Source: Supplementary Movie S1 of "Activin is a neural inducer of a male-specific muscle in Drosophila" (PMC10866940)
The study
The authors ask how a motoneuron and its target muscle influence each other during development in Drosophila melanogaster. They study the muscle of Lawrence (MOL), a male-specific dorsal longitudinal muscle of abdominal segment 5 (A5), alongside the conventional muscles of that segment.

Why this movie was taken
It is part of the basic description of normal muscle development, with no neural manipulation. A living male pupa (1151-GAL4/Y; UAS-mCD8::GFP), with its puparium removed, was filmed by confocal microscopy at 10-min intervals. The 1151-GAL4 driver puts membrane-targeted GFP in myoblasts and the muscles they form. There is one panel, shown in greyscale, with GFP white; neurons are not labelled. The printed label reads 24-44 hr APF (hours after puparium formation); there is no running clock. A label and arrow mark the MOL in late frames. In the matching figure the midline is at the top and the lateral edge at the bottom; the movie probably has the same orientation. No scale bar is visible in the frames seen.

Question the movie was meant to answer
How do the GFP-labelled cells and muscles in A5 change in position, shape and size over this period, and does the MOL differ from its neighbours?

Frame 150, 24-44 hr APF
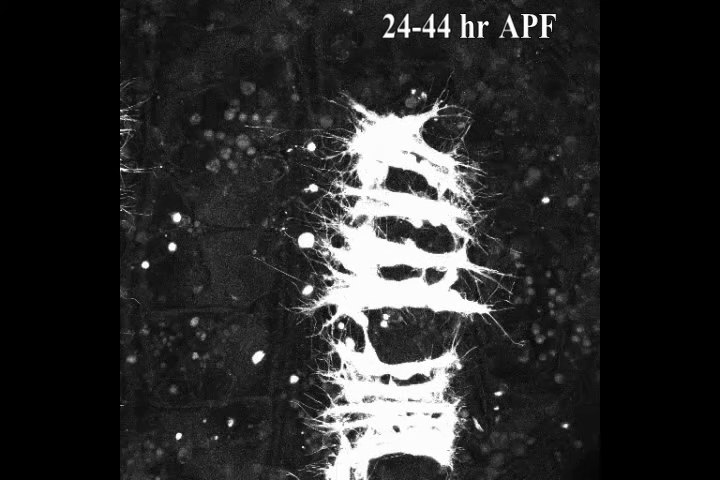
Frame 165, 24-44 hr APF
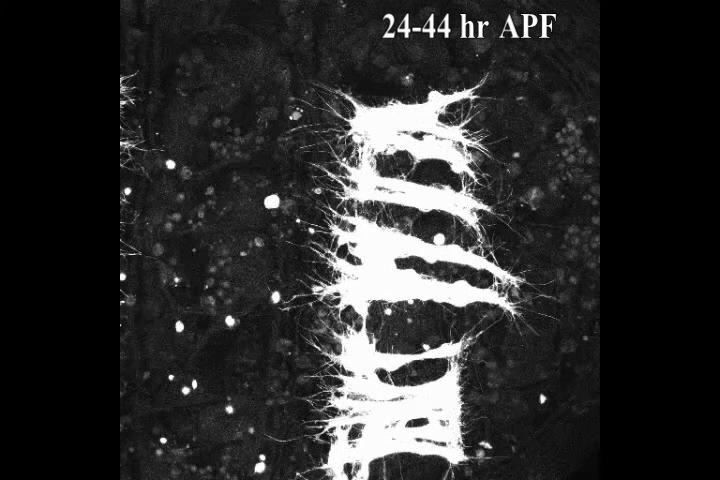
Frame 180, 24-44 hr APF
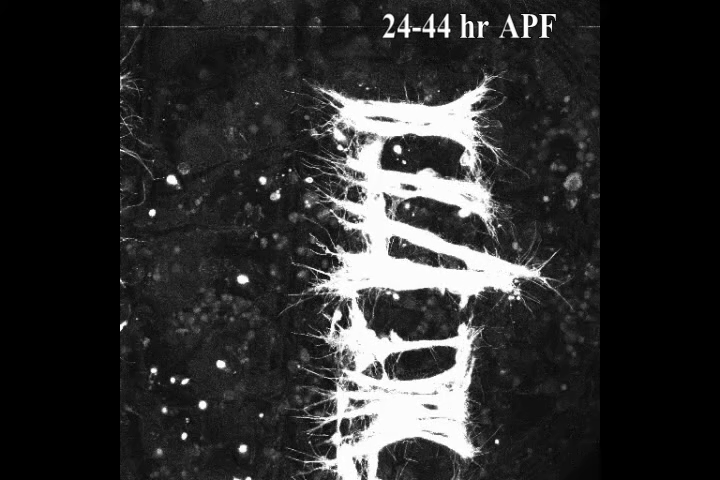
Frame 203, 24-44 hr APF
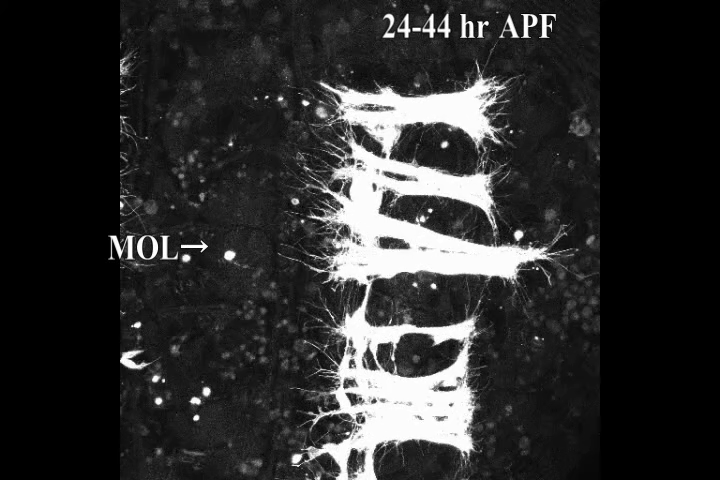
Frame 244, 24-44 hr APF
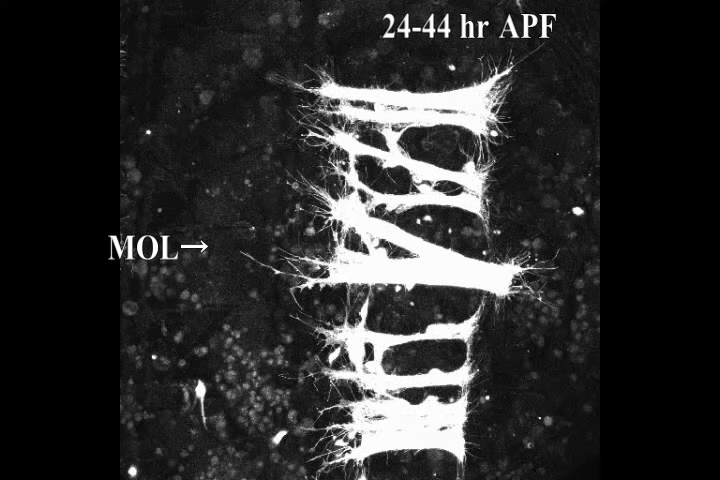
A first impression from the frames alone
Conventional fibres stop at a common straight border, and the MOL pair crosses it. Frames show the lateral fibres ending flush along a smooth, straight edge by about frame 166, while the two future MOL strands already extend well past that line. The MOL end stays beyond it for the rest of the movie. The male-specific difference therefore appears as early overshoot of a line that stops its neighbours, before the trunk becomes obviously thick. Inference: the line may be a row of tendon cells or a segment-border cue that MOL precursors ignore or cannot yet sense.

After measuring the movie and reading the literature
Male-only muscle grows past its neighbours' stopping line
In 2 of 2 normal male pupae that could be measured, the ordinary belly muscles stopped at a shared line while the future male-specific muscle grew past it, which is how the paper's published attachment map for this muscle first appears during development.

What could not be tested comes first. No movie marks tendons or the segment border and none shows a female, so the nature of the line, the cause of crossing and the male specificity of its early stage are untested here.

What is seen: conventional dorsal fibres in male A5 end on a common line and the future muscle of Lawrence (MOL) passes it, in 2 of 2 normal males that could be measured; a third normal movie is too oblique. In movie 1 the tip is about 8 px past a line fitted to the other ends at 30.0 h, 31 px at 30.7 h and 57-59 px at 32-33 h, against 1-4 px scatter. By scale bar the peak is near 33 um. Later values are mostly 30-45 px to 38 h, but one reading at 39.8 h is 60 px, so a decline is only tentative. After that the border fades and fits fail, though brightened frames still show the MOL beyond the line. In movie 2 hand-placed points give 15-39 px at four times.

Three things speak against the first reader's wording. At frame 166 only lateral fibres are flush. The two MOL strands together are already as thick at 31 h as later. And in movie 2 a fibre just lateral to the MOL also crosses by about 13-16 px, by eye, before settling on the line, so the line is not an absolute stop.

The explanation is largely in the paper. It states that the MOL attaches posteriorly in a2 of A6 and conventional muscles in a1, draws this in Fig. 1C, and identifies MOLs by it. Fig. 2C-F shows these very frames, with a legend saying conventional fibres stop at the apodeme and cease making filopodia. Most likely, then, the line is the conventional attachment row and the MOL grows to its own target. Losing filopodia at tendons is known in embryonic muscles.

One weak lead remains, from 1 of 1 silenced male. Its presumptive MOL passes the conventional neighbour by 24-40 px at 36-38 h, then falls to about 4 px at 39.9-40.3 h and none at 41.4 h. The paper reports first-fibre fragmentation at 39 h 40 min and shows images in Fig. 4G-H, but the text I read does not describe the end position. Fat-body clutter, or loss of the longer strand, could explain it.

Supplementary Fig. S1 was read by caption only, though its movie was viewed. Verdict: real, repeats, and already in the source paper.

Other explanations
1. Artefact of drift, saturation or threshold. Against: measured relative to neighbours in the same frame, holds at two thresholds, and seen in 2 of 2 measurable normal males. About 2%.

2. MOL precursors are insensitive to the line's stop cue. For: they cross with active processes. Against: a more posterior target explains the same; a neighbour also crosses in movie 2. Not tested. About 25%, compatible with the main explanation.

3. By-product of larger fibre size. For: the pair is already bulky at 31 h. Against: the thick medial bundle (27-31 px) stops at the line. About 15%.

4. Overshoot needs motoneuron firing. Against: in 1 of 1 silenced male the presumptive MOL still passes its conventional neighbour (24-40 px at 36-38 h). Completeness of silencing at that stage was not tested. About 10%.

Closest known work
PMC10866940 (opened; the source, and nearest): the same attachment shift and the same frames in Fig. 2. Left as new: only the time course of the overshoot in pixels and the silenced end position, n=1.
PMC6127725 (passages read): embryonic myotubes lose filopodia on tendon attachment through integrin; failure to stop is called overshoot. Same logic, different muscles and stage.
PMC7190187 (passages read): adult dorsal abdominal muscles in cabeza mutants; cites Currie & Bate 1995 and Lawrence & Johnston 1986; no overshoot in those passages.
PMC7431191 (abstract opening only): larval attachment-site choice is intrinsic to muscle identity.
The older MOL papers and the source's ref. 38 were not opened.

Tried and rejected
Automatic line fits after about frame 360: rejected, border GFP fades. Local-neighbour measure: coarse check only, includes processes and misreads neighbours at frames 398 and 446. Movie 3 as a test: rejected. Overshoot before thickening: not supported. Steady decline of overshoot: not supported as steady, since frame 353 reads 60 px. Several low-threshold readings in movie 4 failed and were not used. First script failed on a missing module.

